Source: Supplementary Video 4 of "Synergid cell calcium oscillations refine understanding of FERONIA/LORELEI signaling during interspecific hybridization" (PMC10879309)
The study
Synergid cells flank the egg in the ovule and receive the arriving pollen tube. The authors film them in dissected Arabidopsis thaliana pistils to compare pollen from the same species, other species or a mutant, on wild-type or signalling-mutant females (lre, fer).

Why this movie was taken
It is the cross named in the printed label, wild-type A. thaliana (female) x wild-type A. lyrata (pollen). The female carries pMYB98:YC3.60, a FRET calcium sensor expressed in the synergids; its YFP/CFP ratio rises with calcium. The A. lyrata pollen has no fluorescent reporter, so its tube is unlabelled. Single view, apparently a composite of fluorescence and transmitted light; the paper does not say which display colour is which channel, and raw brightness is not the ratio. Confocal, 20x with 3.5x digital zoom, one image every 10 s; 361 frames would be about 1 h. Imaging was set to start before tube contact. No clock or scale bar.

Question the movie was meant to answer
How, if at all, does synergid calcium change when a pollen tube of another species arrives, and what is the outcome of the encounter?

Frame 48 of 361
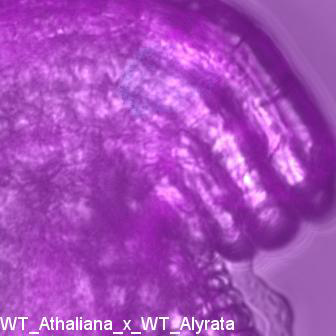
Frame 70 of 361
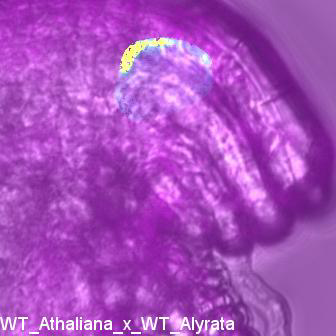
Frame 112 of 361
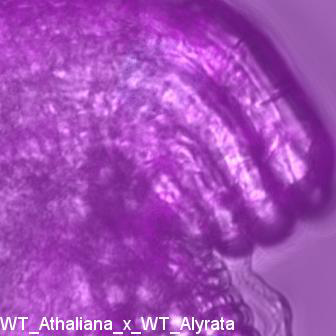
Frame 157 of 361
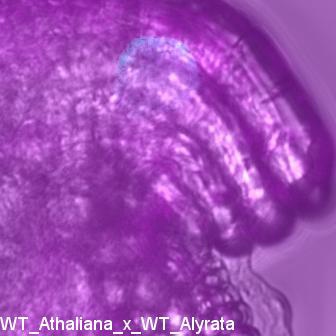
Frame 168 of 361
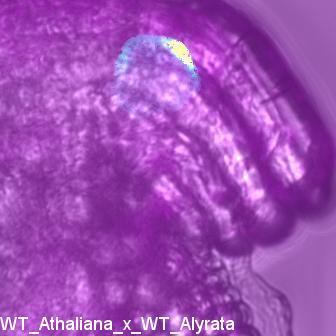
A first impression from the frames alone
Foreign pollen cross evokes an abrupt onset of near-normal synergid pulsing. After about 7.5 quiet minutes the whole oval brightens in one 10 s step. It then pulses about once a minute (22 pulses by frame 166), and interior and margin rise together while neighbouring tissue does not. The rate matches this study's same-species film. If an A. lyrata tube is the trigger, the synergid decoder accepts a congener's tube, and any species barrier would lie after the first calcium response. The trigger is inferred because no tip or contact is visible.

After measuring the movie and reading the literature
Foreign pollen sets synergids pulsing: already reported
In one Arabidopsis thaliana ovule given pollen of a sister species, the tube-receiving cells start pulsing about 7.5 minutes into the film, which the paper already plots and states, but its two halves often pulse at different times and not as one unit.

Synergids answer an arriving pollen tube by pulsing their calcium. The reader saw pulsing begin abruptly in a wild-type A. thaliana ovule given A. lyrata pollen, and inferred that the synergid accepts a relative's tube at this first step.

Three needed tests cannot be run: YFP against CFP, contact against first pulse, and an unpollinated ovule. Cause and timing are therefore not shown by this film.

The onset is real. In this one ovule the oval goes from baseline at frame 45 to +51 grey levels at frame 46, baseline SD 0.85, with flat neighbouring tissue and no image shift. It is not without warning: weak events appear at frames 2, 11 and 38.

The oval does not pulse as one. Clustering finds an upper and a lower domain, most simply the two synergids. Each gives 22 peaks at a median of 50 s; a whole-oval mean counts 27. Frame 46 is shared; then lower fires at 51, 56 and 62 and upper at 53, 58 and 63. Of 22 upper peaks, 8 are simultaneous with a lower one and 12 find the lower domain near baseline. This is not stable antiphase, nor is coincidence clearly above chance (p = 0.054 and 0.114), so the coordination is unresolved.

The other films point the expected way. Pulse trains appear in 3 of 3 wild-type-female films. The lre and fer films with A. lyrata pollen, one ovule each, show noise and slow humps without a comparable train. The paper does count smaller peaks in mutants: attenuated, not silent.

The paper already reports the finding. Abstract and Results state that A. lyrata tubes trigger FER/LRE-dependent oscillations in ten crosses and that recognition fails afterwards or in parallel. Fig. 3A's top trace is this ovule, matched by the onset, the hump at 27-40 min in one cell and the bump near 51.5 min. Intervals do not differ significantly from same-species pollen, but amplitude is lower; 'near-normal' holds for rate only.

Two cautions remain. The authors took the first transient as the contact marker because this tube is unlabelled, so contact before calcium cannot be argued from it. Yet Fig. 3A places the first large pulse 7.4 min after stated contact, apparently on the movie's clock.

What is left is the loose timing between two domains, plotted but not described, clear in 1 of 4 pulsing films. Supplementary Figs 2 and 5, with the replicates, were not available, and the two 2014 studies could not be read. I score the finding as in the source paper.

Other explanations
1. Spontaneous or dissection-evoked pulsing without a tube. For: weak events at frames 2, 11 and 38; no unpollinated control. Against: no comparable train in 2 of 2 mutant movies, though that shows FER/LRE dependence, not the presence of a tube. About 0.07.
2. Calcium rise at tube approach, before contact (a modifier of the main reading, not exclusive). For: in Videos 1 and 7 pulsing runs from near the first frames and Fig. 2E plots pulses before time 0. Not testable here. About 0.3.
3. Focus or stage artefact. Field-wide steps occur near frames 50, 69, 169, 213, 228, 285 and 310; none is at 46, and pulses are confined to the oval. About 0.02.
4. Ratio noise at low signal at the edge. It may exaggerate rim amplitude and explain speckle, but not ordered pulses in two coherent domains. About 0.03 as the whole cause.
5. For the two domains only: one cell seen through changing focus, or two parts of one cell. Against: opposite halves at baseline in frames 58, 109, 115 without image shift. The two-cell identity is inferred from Fig. 3A's left/right traces; no cell border is visible. About 0.1.

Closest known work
Nearest: PMC10879309 (opened), the source: same ovule plotted, same conclusion. Left as new: only a description of how the two plotted curves relate. It already says oscillations occur in both synergids, and that receptive and non-receptive cells could not be assigned.
PMC4792959 (opened, passages only): A. lyrata tubes are guided to A. thaliana embryo sacs but reception fails with overgrowth; same cross and outcome; no synergid calcium in the passages returned.
PMC4412406 (opened, passages only): TURAN/EVAN in tube reception; cites Ngo et al. 2014; no calcium imaging in the passages.
PMC12786044 (opened, passages only): RALF-FERONIA review, lists RALF4/19 as triggering Ca2+ oscillation; no between-species recording in the passages.
PMC4143946 (Denninger et al. 2014): tried, not in the open collection. Ngo et al. 2014: not found by search. The source cites both for same-species oscillations; whether they describe timing between the two cells is unchecked.

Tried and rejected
Looked for a tube tip or transmitted-light change before frame 46: nothing localised above field-wide background, with no positive control for an unlabelled tube, so not evidence of absence. Colour-based YFP/CFP test: not usable. Fixed lag between domains: lag 2 gives r 0.50 in frames 46-75 but does not hold later; zero-lag r 0.27 overall, so stable antiphase is rejected. A first clustering kept one connected piece, omitted the upper domain and gave a misleading r of 0.68; replaced by a check. 'Each cell keeps its own rhythm' was dropped: equal medians of 50 s and 8 of 22 shared frames do not show independence.

